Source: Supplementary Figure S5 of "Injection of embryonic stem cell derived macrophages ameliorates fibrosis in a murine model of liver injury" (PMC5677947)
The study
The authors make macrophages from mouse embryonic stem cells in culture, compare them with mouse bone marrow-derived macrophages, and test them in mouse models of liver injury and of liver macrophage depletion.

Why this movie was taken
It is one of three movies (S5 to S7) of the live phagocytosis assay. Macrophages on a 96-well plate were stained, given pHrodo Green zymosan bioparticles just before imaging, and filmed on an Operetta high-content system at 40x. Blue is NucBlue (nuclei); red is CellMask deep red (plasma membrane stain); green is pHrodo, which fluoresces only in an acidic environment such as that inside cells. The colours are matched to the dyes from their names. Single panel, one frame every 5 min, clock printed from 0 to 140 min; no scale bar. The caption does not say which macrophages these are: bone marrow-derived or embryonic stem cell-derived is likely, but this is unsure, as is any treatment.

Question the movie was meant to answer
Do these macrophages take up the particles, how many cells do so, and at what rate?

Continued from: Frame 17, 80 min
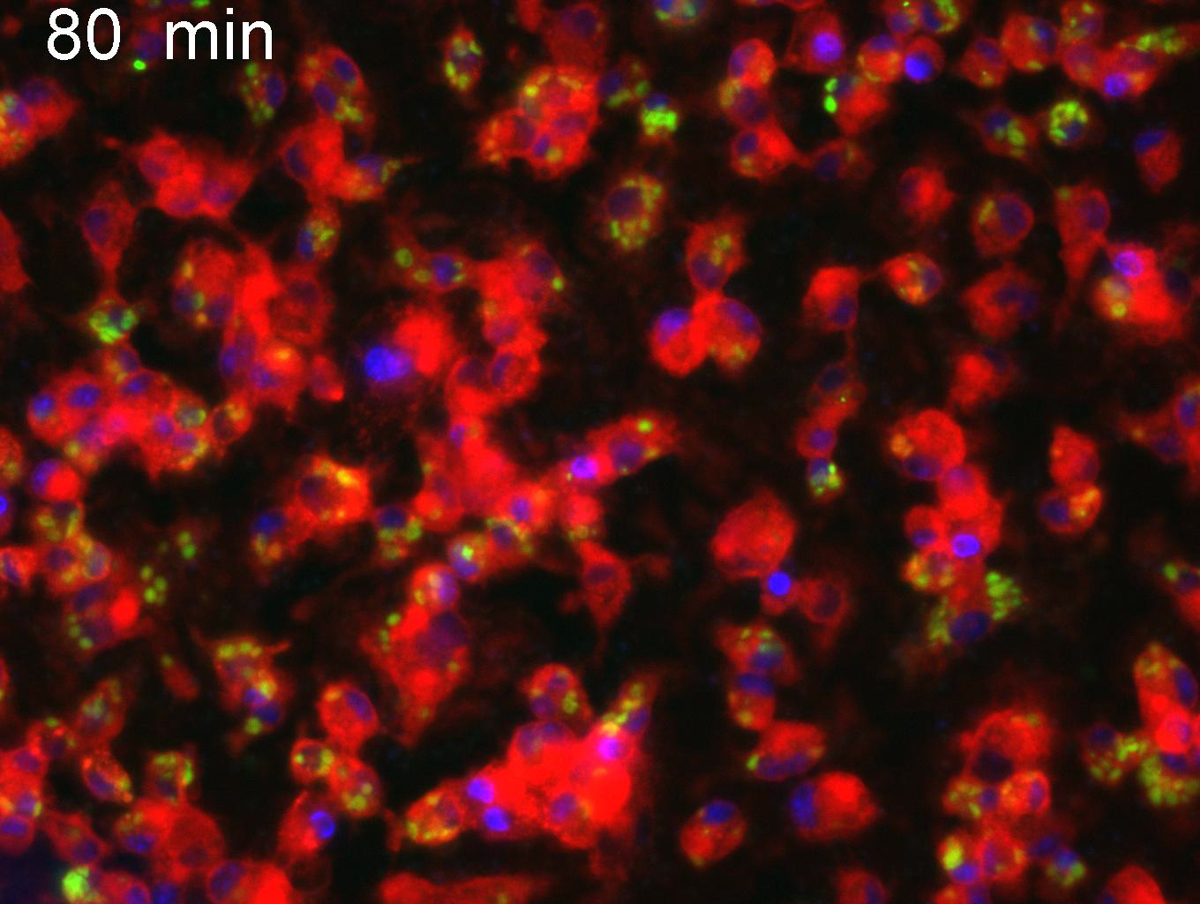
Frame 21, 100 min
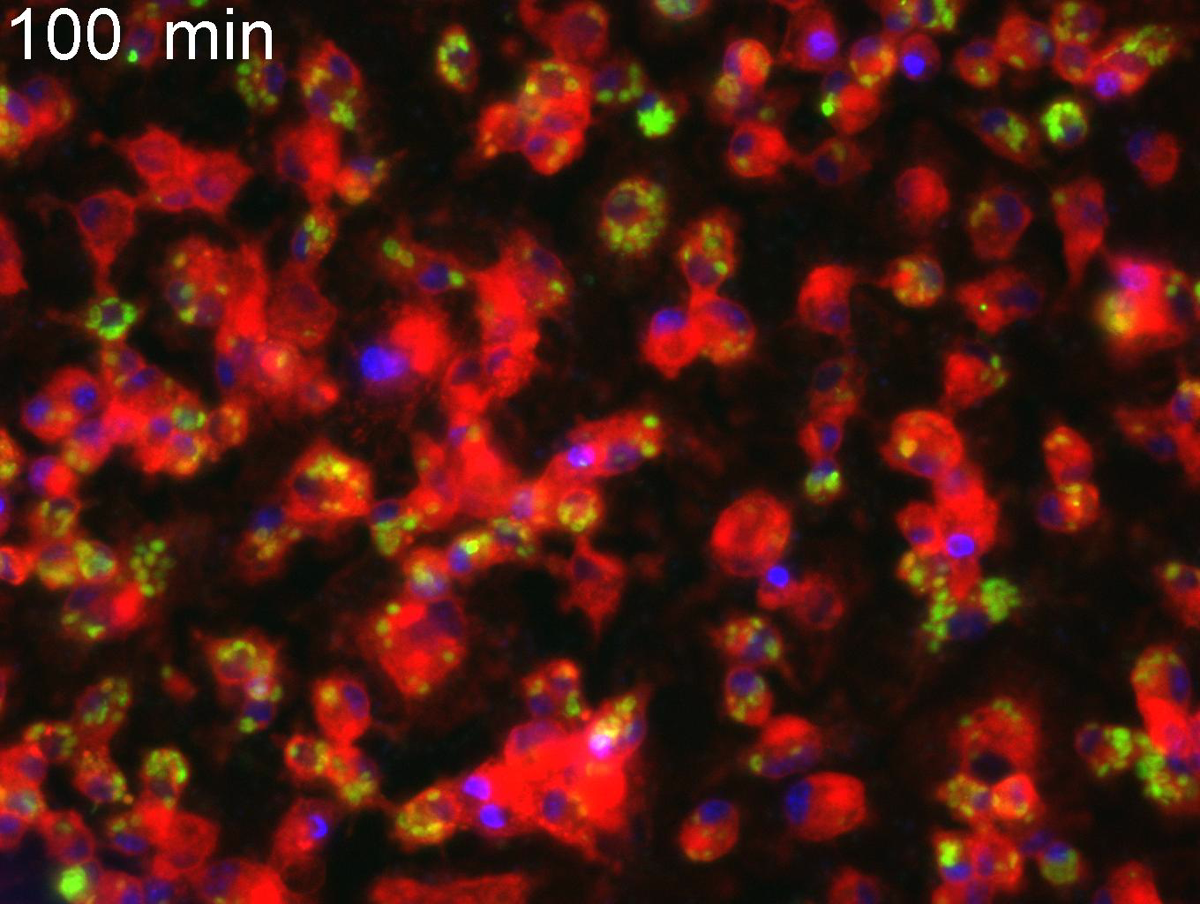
The macrophages keep acidifying cargo through 100 min with no clear plateau, and late starters are still joining. Above the right-hand column, a cell that was dark until 85 min shows puncta at one margin by 90 min and gains more by 100 min. Its upper neighbour acquires a single sharp punctum over the same period. Their late start suggests that delayed particle contact or engulfment, not inability, kept some cells dark, though slow acidification of earlier cargo would look similar.

Established feeders also brighten. At the foot of that column, two hazy clusters flanking a nucleus become denser, with more distinct puncta, consistent with further uptake or falling phagosomal pH; sharper focus may contribute.

Shape changes continue. At the left, two scattered groups of particles gather into one cluster, probably as a thin, weakly stained cell contracts or moves phagosomes inward. The large cell above the bottom clump withdraws its tapered end and rounds up. The large oval cell and the upper-left trio remain largely without pHrodo, so uptake is still uneven.

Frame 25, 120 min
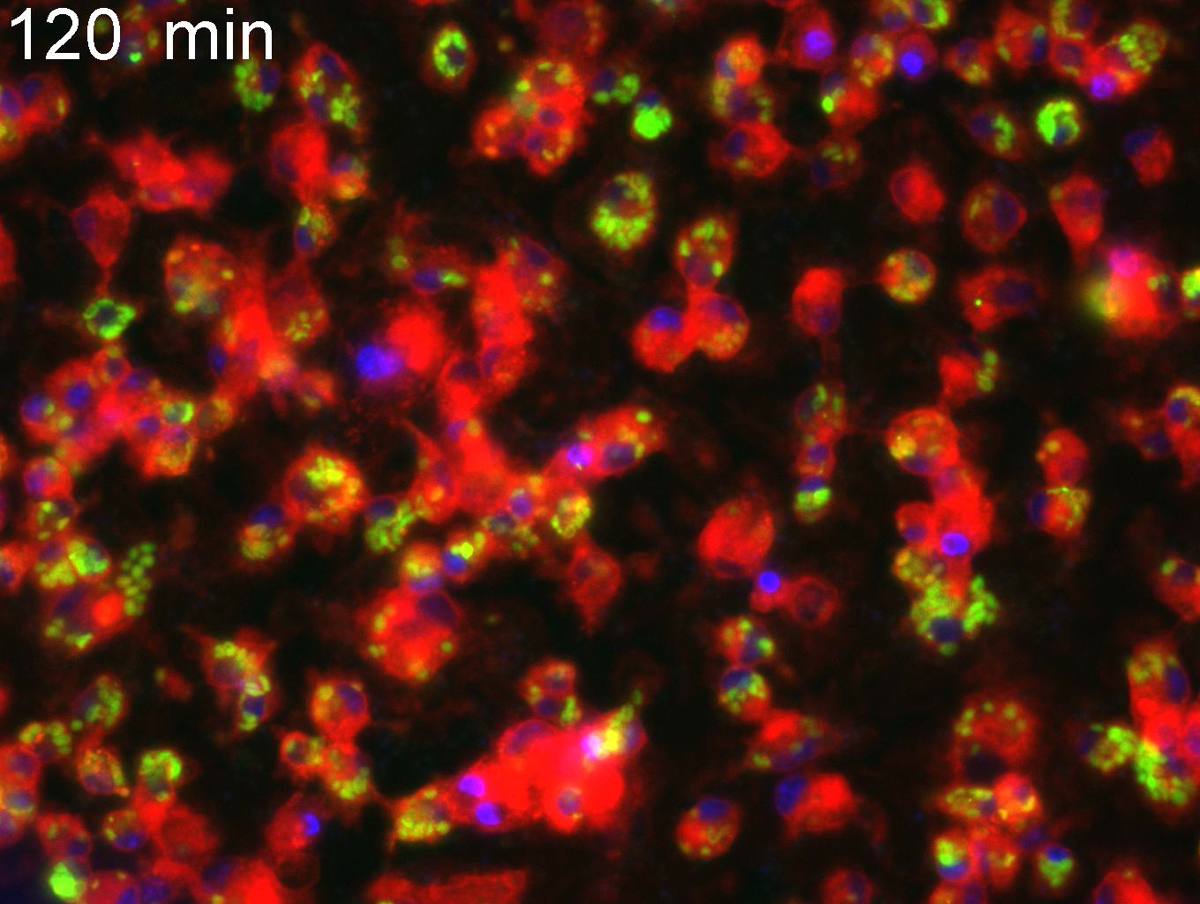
The macrophages go on acidifying cargo through 120 min, now mostly by intensifying signal in cells that had already fed. In the large round cell above centre, puncta become brighter and more crowded around the nucleus, consistent with further uptake or falling phagosomal pH. A few weak cells also catch up: the upper cell of the short chain left of the right-hand column goes from faint patches to several distinct puncta, mainly after 110 min.

Cargo is rearranged too. At the foot of the right-hand column, the two clusters flanking a nucleus join into a horseshoe around it by about 110 min and hold there. Inward transport along microtubules or contraction of the cell body could do this.

Feeding remains uneven. The cell with one sharp punctum still has just one, so early capture has not led to visible loading. The large oval cell becomes angular but stays largely without pHrodo, and the upper-left trio draws together with little signal, so motility and feeding are not tightly coupled here.

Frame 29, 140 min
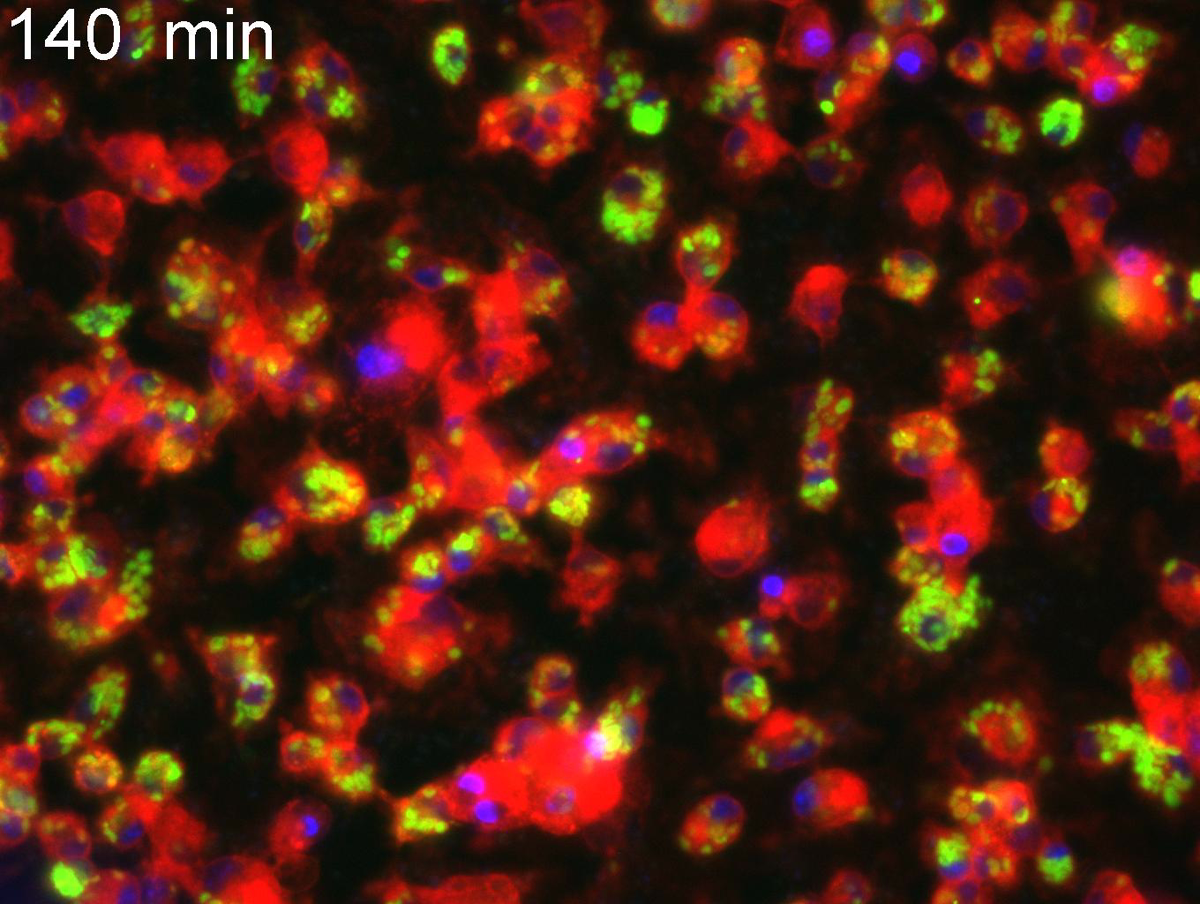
The macrophages end the movie still gaining acidified cargo, mainly by concentrating and brightening it in cells that had already fed. At the foot of the right-hand column, the horseshoe of cargo closes into a compact ring around the nucleus by about 135 min, probably as the cell contracts and phagosomes move inward. The upper cell of the short chain stretches and its puncta become larger and brighter, consistent with further uptake, phagosome fusion or falling pH.

The large oval cell rounds up, and the faint marginal puncta it has carried since about 75 to 80 min brighten a little. It is therefore a late, weak feeder rather than a non-feeder, though surface-held particles would look similar. The single-punctum cell and upper-left trio remain poor feeders.

Over 140 min, most cells became positive, with the first puncta at about 15 min and no clear plateau. Without an exact cell count or an uptake-blocked control, pHrodo gives the pace of acidified uptake, not a true engulfment rate.

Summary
Macrophages bind zymosan, draw actin-driven membrane around it, seal it into phagosomes and acidify them. pHrodo reports the acidified result, so it trails engulfment. From 0 to 10 min these macrophages remodelled their edges but carried almost no signal beyond faint, unchanging speckle. About ten new puncta appeared by 15 min; by 25 min about 50 marked some 30 to 40 cells, and by 40 min about 110 marked perhaps 50 cells. Between 40 and 100 min, new cells became positive while established feeders gained puncta; probably two thirds or more had some cargo by 80 min. From 100 to 140 min, roughly three quarters of the gain lay in or close to cells that had already fed, with a few late starters.

Cargo often gathered around nuclei, in rings, a horseshoe or compact clusters, as cells rounded or drew in processes. Inward transport along microtubules and actomyosin contraction probably contribute, but neither is labelled. Feeding stayed uneven: some cells ended packed with cargo, while active neighbours had little or none.

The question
The movie answers partly. Uptake is well supported: puncta appear in the same cells, brighten and move around nuclei (15, 40, 100 and 140 min). By 140 min roughly four fifths or more of the cells have cargo, but this is an estimate; crowding, thick clumps and strong CellMask signal prevent an exact count. The first puncta appear after about 15 min. From 25 min their number climbs almost linearly, about four per minute across the field, to more than 500. Total signal rises about twice as fast after 90 min as at 30 to 55 min, as cargo brightens as well as multiplies, without a plateau. This combines binding, engulfment and acidification, so it is not an engulfment rate. Some puncta could be surface-held. The other two movies of the series also show uptake, so neither serves as an uptake-blocked control. The uncertain macrophage source also prevents any comparison between bone marrow-derived and stem cell-derived cells.

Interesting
Early feeders tend to end heavily loaded: in about 100 followed cells, pHrodo at 40 min is moderately correlated with pHrodo at 140 min (rank correlation about 0.5), whereas CellMask strength at 40 min does not predict it. Lasting differences in receptors or maturity could explain this, but so could local particle supply, and overlapping cells blur the measurement. Confidence is moderate; a second, differently labelled particle dose would separate these.

One particle near the upper left can be followed alone. It creeps toward a dim nucleus from 10 to 30 min while faint, then brightens about eightfold by 40 min once beside it. Transport before acidification is the likely reading, with drift and late capture as the alternative. Confidence is moderate; a pH-insensitive label on the particle and a brighter membrane marker would test it.

Several nuclei in the thick clumps and right-hand column roughly double or more in NucBlue signal between 20 and 80 min, while nuclei elsewhere mostly fade. Chromatin condensation in stressed cells, slow dye entry into piled-up cells or better focus could cause this. Some cells become compact, but the area covered by CellMask hardly changes from 40 to 140 min, so the layer as a whole does not contract. Confidence in the cause is low; annexin V, a viability dye and particle-free cells would help.

